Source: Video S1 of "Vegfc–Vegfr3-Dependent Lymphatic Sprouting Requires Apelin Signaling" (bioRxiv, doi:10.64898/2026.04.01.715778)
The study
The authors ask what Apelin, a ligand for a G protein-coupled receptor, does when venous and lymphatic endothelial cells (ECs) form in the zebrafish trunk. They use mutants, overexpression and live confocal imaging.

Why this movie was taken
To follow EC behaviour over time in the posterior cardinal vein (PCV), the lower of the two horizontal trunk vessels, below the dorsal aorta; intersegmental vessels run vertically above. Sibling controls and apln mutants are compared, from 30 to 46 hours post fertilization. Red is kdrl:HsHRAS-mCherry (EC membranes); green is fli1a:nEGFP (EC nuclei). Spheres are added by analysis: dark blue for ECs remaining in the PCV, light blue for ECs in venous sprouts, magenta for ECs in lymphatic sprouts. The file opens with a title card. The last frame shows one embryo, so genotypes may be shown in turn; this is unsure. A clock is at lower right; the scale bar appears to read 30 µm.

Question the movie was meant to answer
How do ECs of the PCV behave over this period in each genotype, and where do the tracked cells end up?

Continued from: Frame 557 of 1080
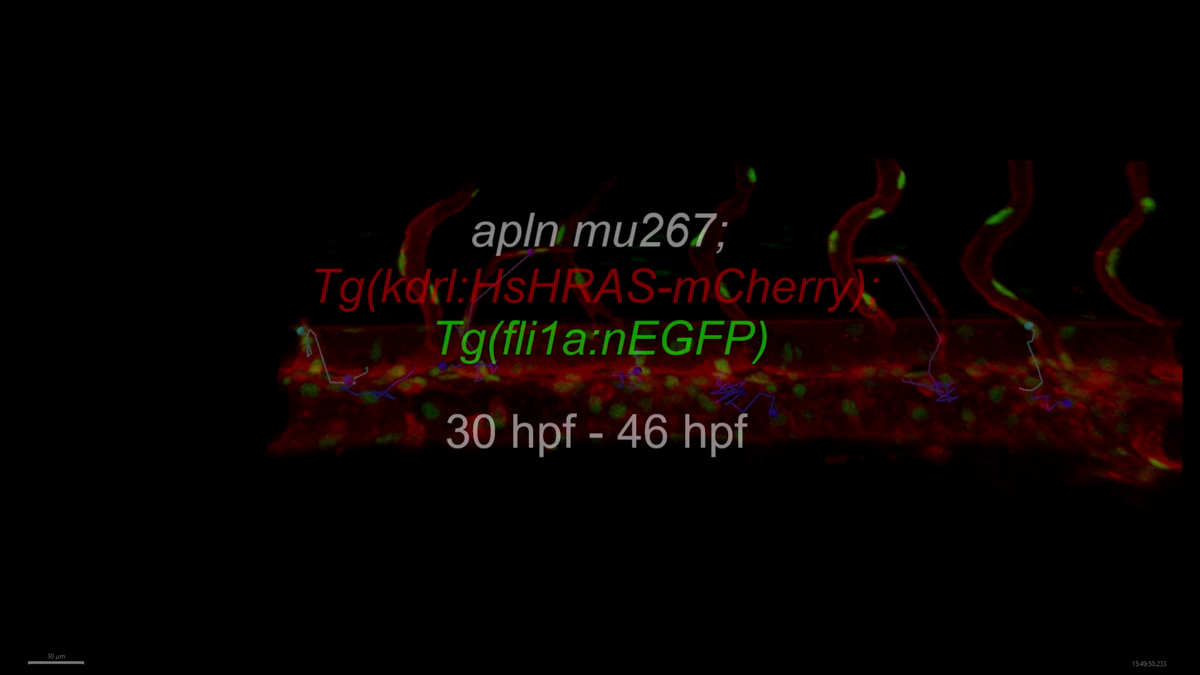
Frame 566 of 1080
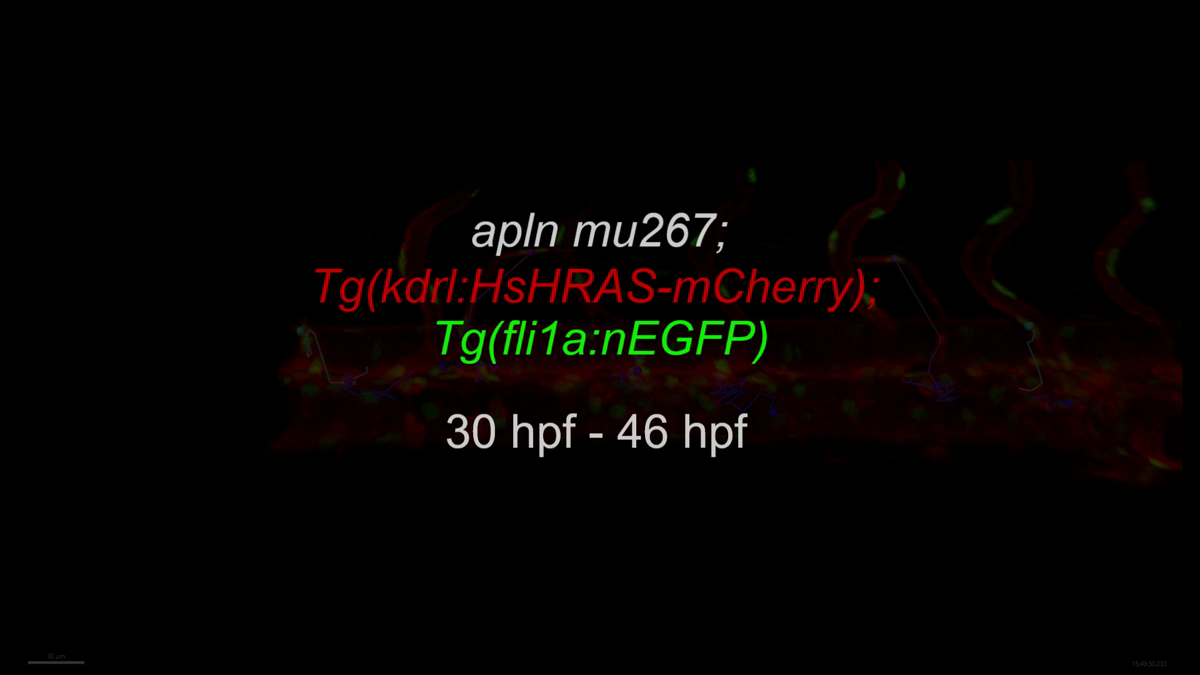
The vasculature does not change here: the first embryo, probably the sibling control, stays at its 46 hpf endpoint, with nuclei, sprouts and tracks in place as the picture fades.

No mutant tissue is visible yet. When it appears, its intersegmental vessels at 30 hpf will matter as much as its PCV. In other work, loss of Apelin signalling slows growth of these artery-derived vessels (PMC7567607), and embryos carrying this same *apln* mu267 allele have many truncated vessels at 32 hpf (PMC11225789). Venous sprouts need these vessels as partners, while lymphatic precursors later use arterial ones as tracks. A late or missing secondary sprout could therefore reflect a direct need for Apelin in PCV cells, or an indirect effect of a delayed primary network. Comparing vessel height and lumen state at the start should help weigh these, though it cannot separate them on its own.

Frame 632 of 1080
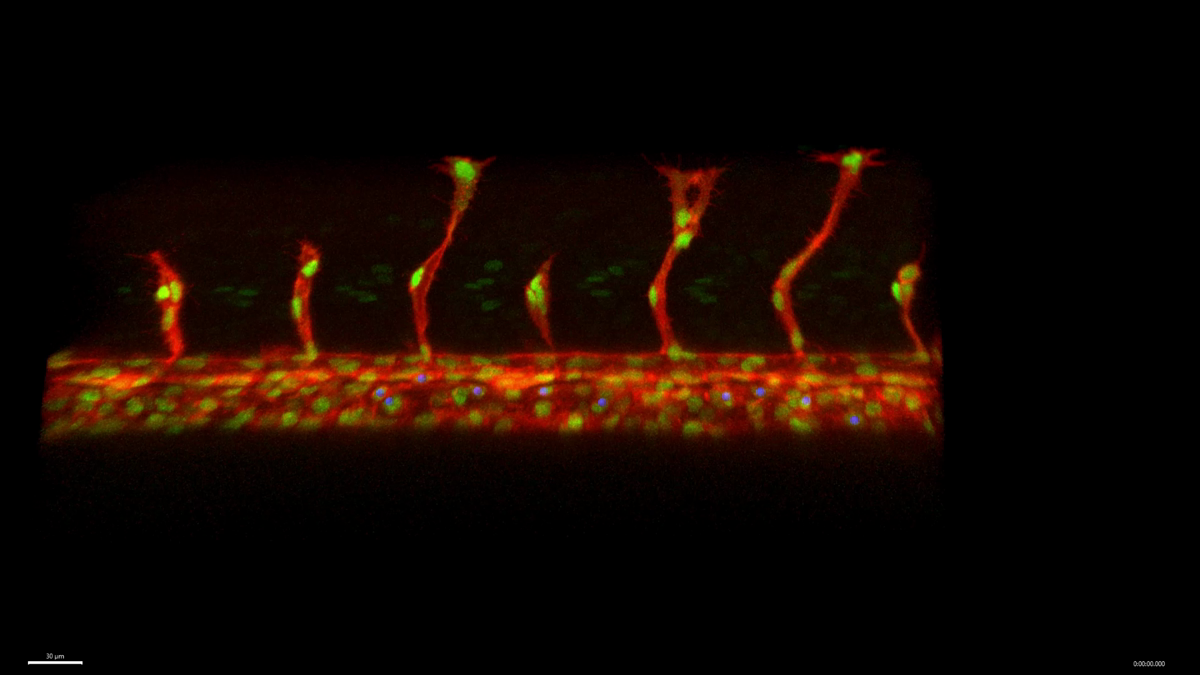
The *apln* mutant, as the preceding card indicates, starts with its primary network incomplete and PCV sprouting not visible. At clock zero (about 30 hpf), three artery-derived intersegmental vessels have climbed roughly 100–110 µm and spread filopodial, T-shaped tips that look unjoined. Four others reach only about 55–65 µm, whereas all six in the first embryo passed the top of its imaged volume, about 77 µm above the aorta. This matches the truncated vessels reported for this allele (PMC11225789). Stems are slender, but the first embryo had no clear bulges at clock zero either, so lumen timing cannot yet be compared. The aorta is also narrower, about 13 µm against 22 µm, so this embryo may be younger in stage or carry less flow.

Filopodia persist on short and tall vessels, so tip cells can still explore: slow advance seems likelier than failed protrusion.

All visible tracked PCV cells carry the vein-retained label, and they include cells well below the dorsal wall. Because the authors chose which cells to track, this does not yet show that none leaves. Delayed primary vessels also keep the indirect explanation open.

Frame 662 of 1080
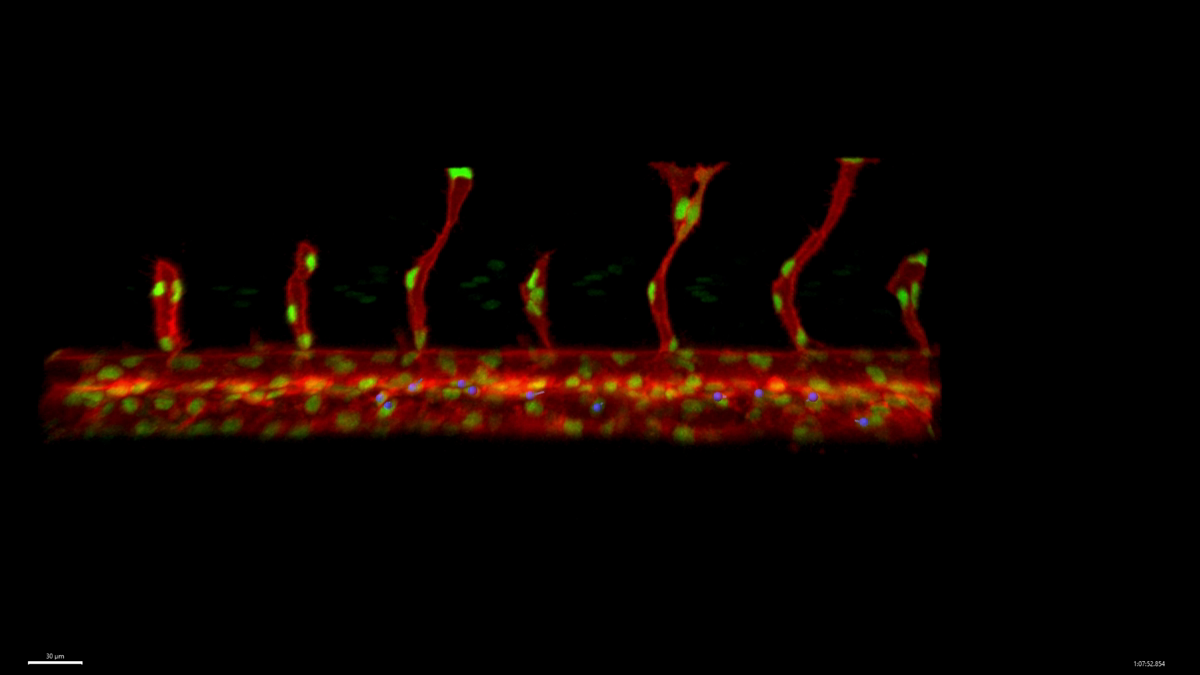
In the *apln* mutant's first 68 minutes (clock 1:07, about 31 hpf), cells rearrange within short intersegmental vessels more than the vessels lengthen. The four short ones gain little height. The outermost broadens, two nuclei now facing each other across its stem, and the one at the opposite end widens around its nuclei. Both may be building multicellular walls before a lumen opens, but neither has clearly ballooned as three control vessels did by one hour. In the vessel with the perforated tip, a nucleus climbs about 12 µm to lie beside its neighbour, so cells without Apelin can still move. Apparently sparser filopodia need caution because the image becomes abruptly smoother.

The tall tips now end flat at the imaging limit, so my height estimates and "unjoined tips" may partly reflect truncation. The aorta widens from about 13 to 19 µm, still short of the first embryo's starting width.

Tracked vein-retained cells shift only slightly within the PCV. One sphere becomes two, possibly a division. No PCV sprout is evident, but the first embryo's were not clear until 2:15, so this is not yet a defect.

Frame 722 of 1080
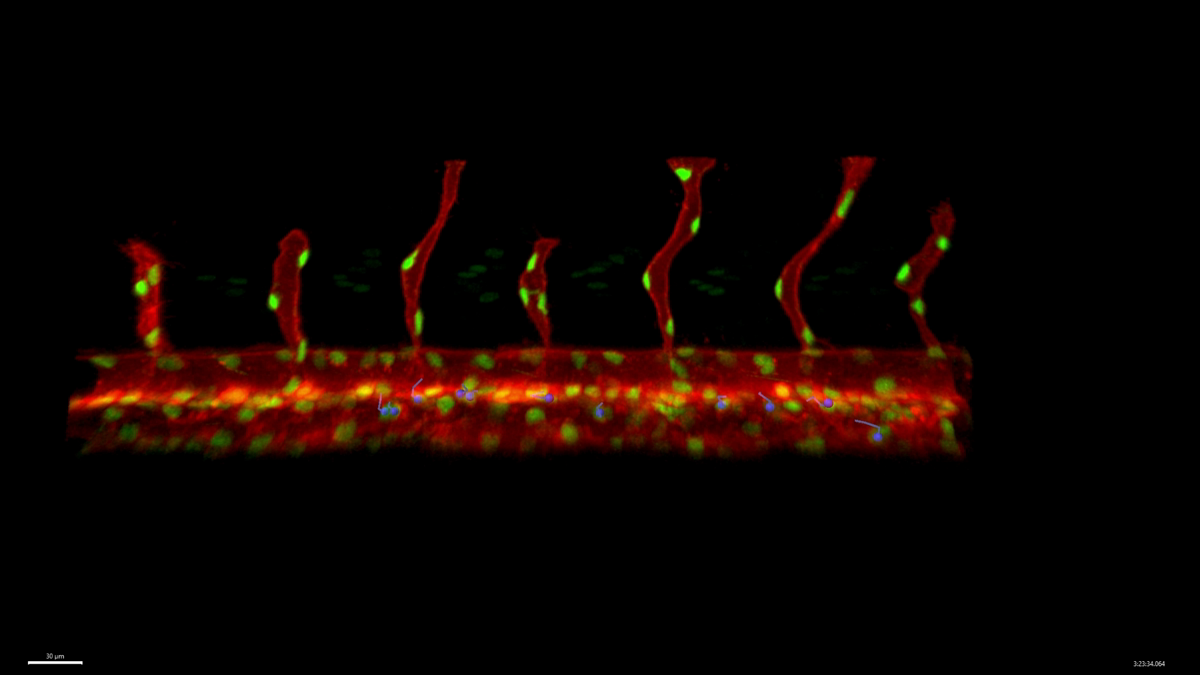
Without Apelin, the intersegmental vessels are catching up by 3:23 (about 33.4 hpf). The short vessel at the far end lengthens by roughly 25 µm and its filopodia-bearing tip is now clear of its nuclei, while the other three short ones gain only about 5–10 µm. In a tall vessel one nucleus climbs about 35 µm at a steady pace, so Apelin is not strictly required for migration.

Several stems turn double-walled, with nuclei displaced to the sides; the second vessel is clearest, already at 2:15, and the perforated tip has resolved into a single tube as its paired nuclei separated. This probably marks lumen opening, about an hour later than in the first embryo, consistent with delay rather than arrest.

Tracked PCV cells remain vein-bound, moving mostly with the tissue. Faint membrane crosses the aortic flank below some vessels, and untracked nuclei lie on the flank beneath the fifth. These could be early venous sprouts, low-set arterial roots or aortic cells. The first embryo by now had membrane rising from the PCV at two sites, one nearly to the aortic roof; no comparable column stands out here, so sprouting may already lag.

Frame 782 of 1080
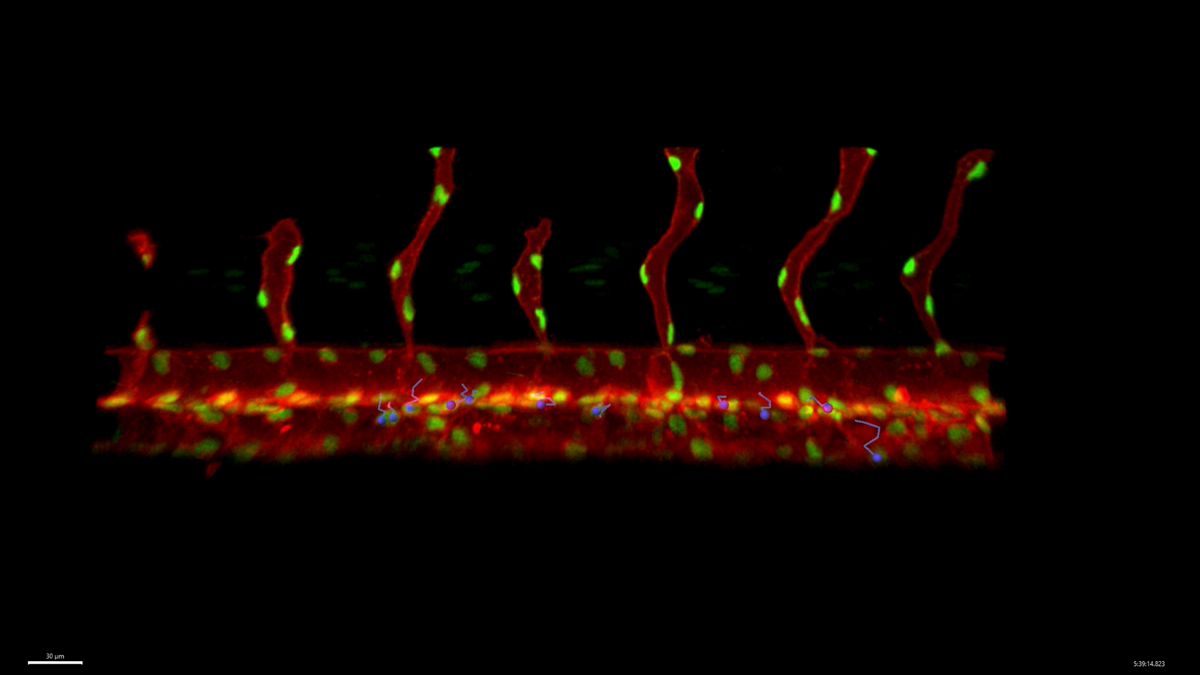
The *apln* mutant's primary network keeps catching up, and by 5:39 (about 35.7 hpf) its PCV may be starting to sprout. The far-end intersegmental vessel extends by at least 30 µm to the imaging limit as its leading nucleus climbs about 40 µm, most of it by 4:31. The second vessel barely grows and the fourth gains about 10 µm, so recovery is uneven. In the third, nuclear EGFP spreads along the stem at 4:31 and separate nuclei lie there later, suggesting division.

Below the fifth vessel, membrane crossing the aortic flank becomes double-walled beside a persistent untracked nucleus, probably a venous sprout though possibly an arterial root. A fine strand also appears between the PCV and the fourth vessel's base. A cluster of specks above the aorta nearby is not clearly joined to a cell. The first embryo's protrusions were clear by 2:15, so the best candidates here come about three hours later, if faint earlier membrane is discounted.

Tracked cells stay in the vein; one moves about 10 µm ventrally, away from the departure side.

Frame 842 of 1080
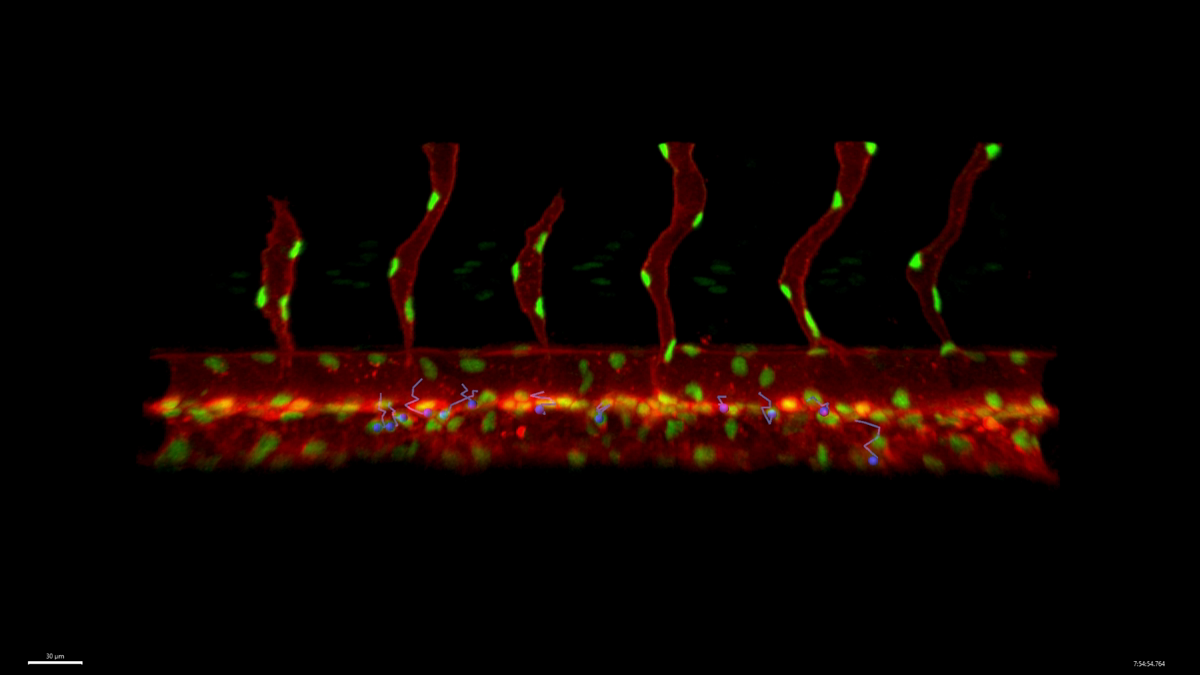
By 7:54 (about 37.9 hpf) the *apln* mutant's arteries are still catching up, while its PCV starts protrusions that do not hold. Beneath the fourth intersegmental vessel, a pointed process rises from the dorsal PCV wall at 6:47 and is gone by 7:54. Beneath the fifth, the possible venous connection thins from double-walled to a single strand. Its untracked nucleus is no longer on the aortic flank, having probably slipped back toward the vein, and the basal vessel nucleus descends to the aortic roof. My reading of an established venous sprout now looks weaker. The sixth vessel's base develops a side branch of uncertain origin.

No tracked mutant cell has left the vein, whereas a venous-sprout nucleus in the first embryo had climbed about 25 µm by now. The ventrally displaced cell stays low. One more sphere appears at 6:47, possibly a second division, so these cells may multiply without departing. Two spheres take on the lymphatic tint over bright vein signal, so that label is possible, though neither cell has departed.

The two short vessels lengthen by roughly 12–16 µm, mostly with nuclei following, so migration is slow but continues without Apelin.

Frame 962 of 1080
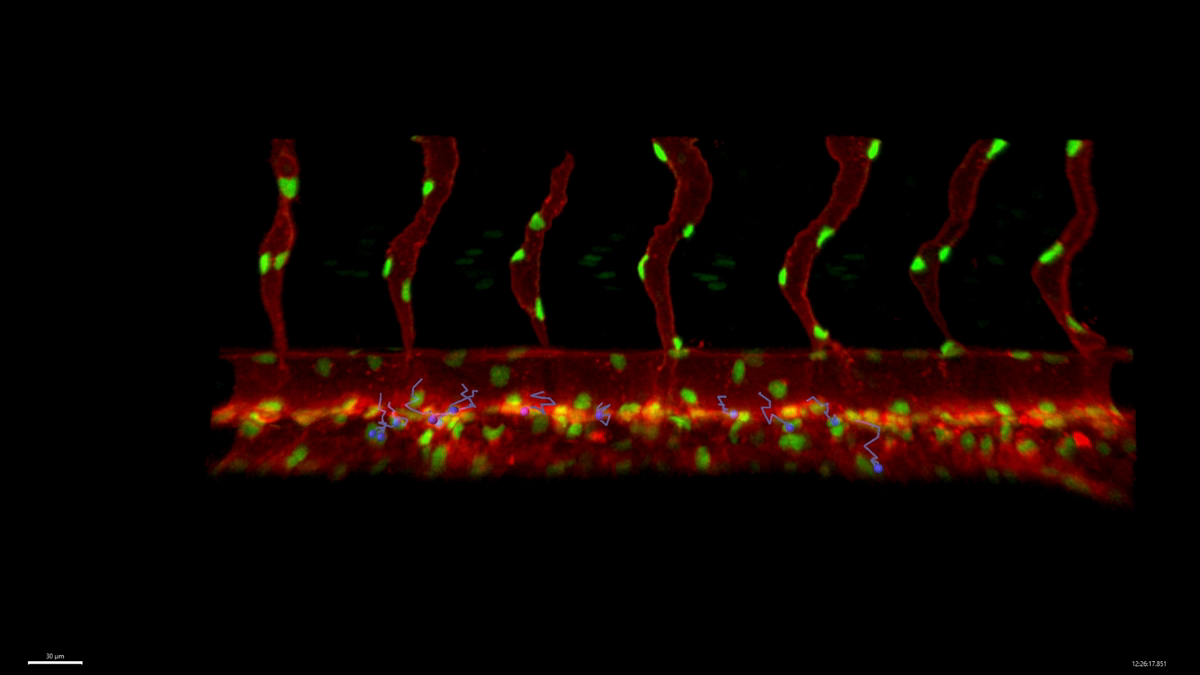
By 12:26 (about 42.4 hpf), the *apln* mutant's arteries have mostly caught up while its tracked PCV cells remain in the vein; in the first embryo, venous and lymphatic nuclei had already climbed by now. An untracked nucleus beneath the fifth vessel pokes about 10 µm above the dorsal PCV wall at 11:18 but is back by 12:26, so PCV cells can still attempt to rise without sustaining it. Because several vessels have been tall throughout without a tracked cell leaving beside them, missing arterial partners alone look a weaker explanation, though earlier delay could still matter.

The second vessel reaches the imaging limit by 10:10, its leading nucleus rising about 35 µm overall; the fourth gains roughly 20 µm but still ends below that limit. In the seventh, one nucleus climbs past its neighbour after 11:18, so cells lacking Apelin still rearrange.

Flank membrane persists below the fifth vessel, and an eighth, newly inside the imaged volume, widens and branches at its base beside an untracked nucleus. Some venous connection may therefore form. The possible lymphatic label I noted was probably overlap: that tint comes and goes.

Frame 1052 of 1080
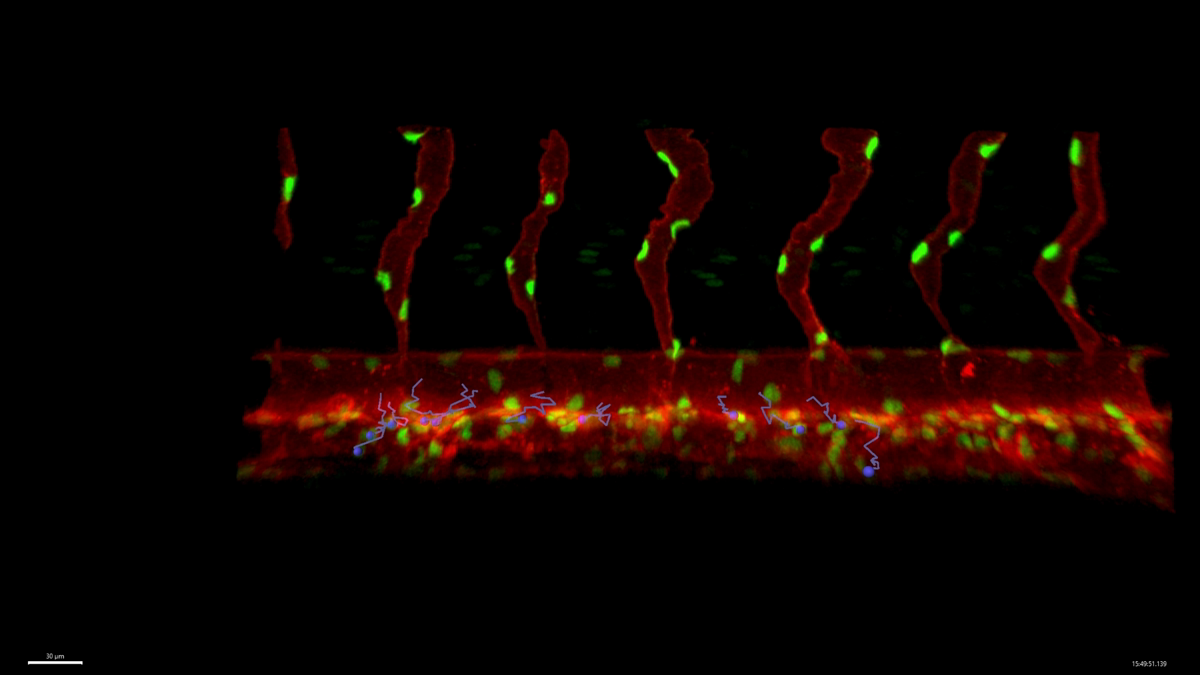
By 15:49 (about 46 hpf), the *apln* mutant's tracked PCV cells have all stayed in the vein, and no lymphatic sprout runs trunk-wise between the vessels as two did in the first embryo. One tracked cell moves about 8 µm ventrally, mostly by 13:34. Slower ventral drift needs caution: the aorta has widened steadily to about 37 µm, carrying the dorsal PCV wall down roughly 20 µm since the start, though tilting could contribute.

The last short artery-derived vessel reaches the imaging limit by 13:34, its leading nucleus ending about 12 µm higher, so failure to leave the PCV outlasts the arterial delay. This favours a need for Apelin in venous sprouting, perhaps in migration, though lasting effects of late arteries or low flow remain possible.

The eighth vessel's branched base resolves toward a single tube as its untracked nucleus climbs about 15 µm. It could be a venous cell joining or an arterial rearrangement, so my evidence for venous connections stays weak. The outermost vessel's lost base probably left the imaged volume.

The authors chose the tracked cells and show one embryo per genotype, so this illustrates a sprouting defect; it does not measure it.

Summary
The trunk posterior cardinal vein (PCV) must keep some endothelial cells while sending others dorsally as venous or lymphatic sprouts. In the first embryo, probably the sibling control, artery-derived intersegmental vessels open lumens from about 31 hpf while tracked PCV cells stay at the dorsal wall. Membrane protrusions rise from the PCV by about 32 hpf; one shrinks and regrows before its nucleus follows. The first venous-sprout nucleus climbs by 37.9 hpf, and lymphatic nuclei follow at staggered times. By 44.7 hpf two lymphatic sprouts run along the trunk at the likely horizontal myoseptum, and by 46 hpf their nuclei have joined them. Two venous-sprout nuclei end near intersegmental vessel bases, while vein-retained neighbours stay in the PCV.

The *apln* mutant begins with several short intersegmental vessels, as reported for this allele (PMC11225789), and a narrow aorta. Lumens open about an hour later than in the first embryo, and the vessels mostly catch up by 42–44 hpf. Protrusions from its PCV are faint, late or short-lived, and the tracked cells remain in the vein at 46 hpf. From other work, Vegfc–Flt4 signalling drives these sprouts (PMC8205915); its activity is not shown here.

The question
The movie answers this partly. In the first embryo, tracked PCV cells divide among three destinations: vein, venous sprout and trunk-wise lymphatic sprout (protrusion from frame 152, departure by 332, endpoints in 548–557). In the *apln* mutant, tracked cells shift along or ventrally within the PCV, none leaves, and no trunk-wise lymphatic sprout appears (frames 632–1052). This supports a need for Apelin in secondary sprouting. It does not show whether Apelin acts directly in PCV cells, on fate or on migration. Untracked cells still make brief attempts (frames 782–962), and possible venous connections (frames 782 and 962–1052) prevent a claim that all sprouting fails. The authors chose the tracks, and one embryo represents each genotype.

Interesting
1. Sprouting cells extend membrane five hours or more before their nuclei leave the PCV, and lymphatic nuclei later move 40–50 µm in about 68 minutes. An anchored tip may let actomyosin move the cell body. The order is fairly certain, the mechanism speculative. Mosaic membrane labelling, myosin reporters and brief myosin inhibition would test it.

2. Some mutant PCV protrusions retract: a pointed process beneath one vessel vanishes within about an hour, and a nucleus that rises about 10 µm returns. Apelin may be needed to sustain sprouts more than to start them, but the first embryo's far-end protrusion also shrank before regrowing. Confidence is moderate for the events and low for the cause. Faster imaging of mosaically labelled PCV cells, with stage-matched siblings, timed Apelin restoration and transplants of receptor-deficient cells, would test it.

3. Some mutant PCV cells move ventrally, one about 8 µm late on. Motility may persist without dorsal direction, but the aorta widens from about 13 to 37 µm and lowers the dorsal PCV wall by roughly 20 µm, so much of the drift may be passive. The first embryo's aorta was wider at the start and settled near 28–30 µm. Low early flow or a younger stage could explain this. Flow measurements and tracking of all PCV nuclei relative to the vein wall in many embryos, with a Prox1 reporter, would test it.

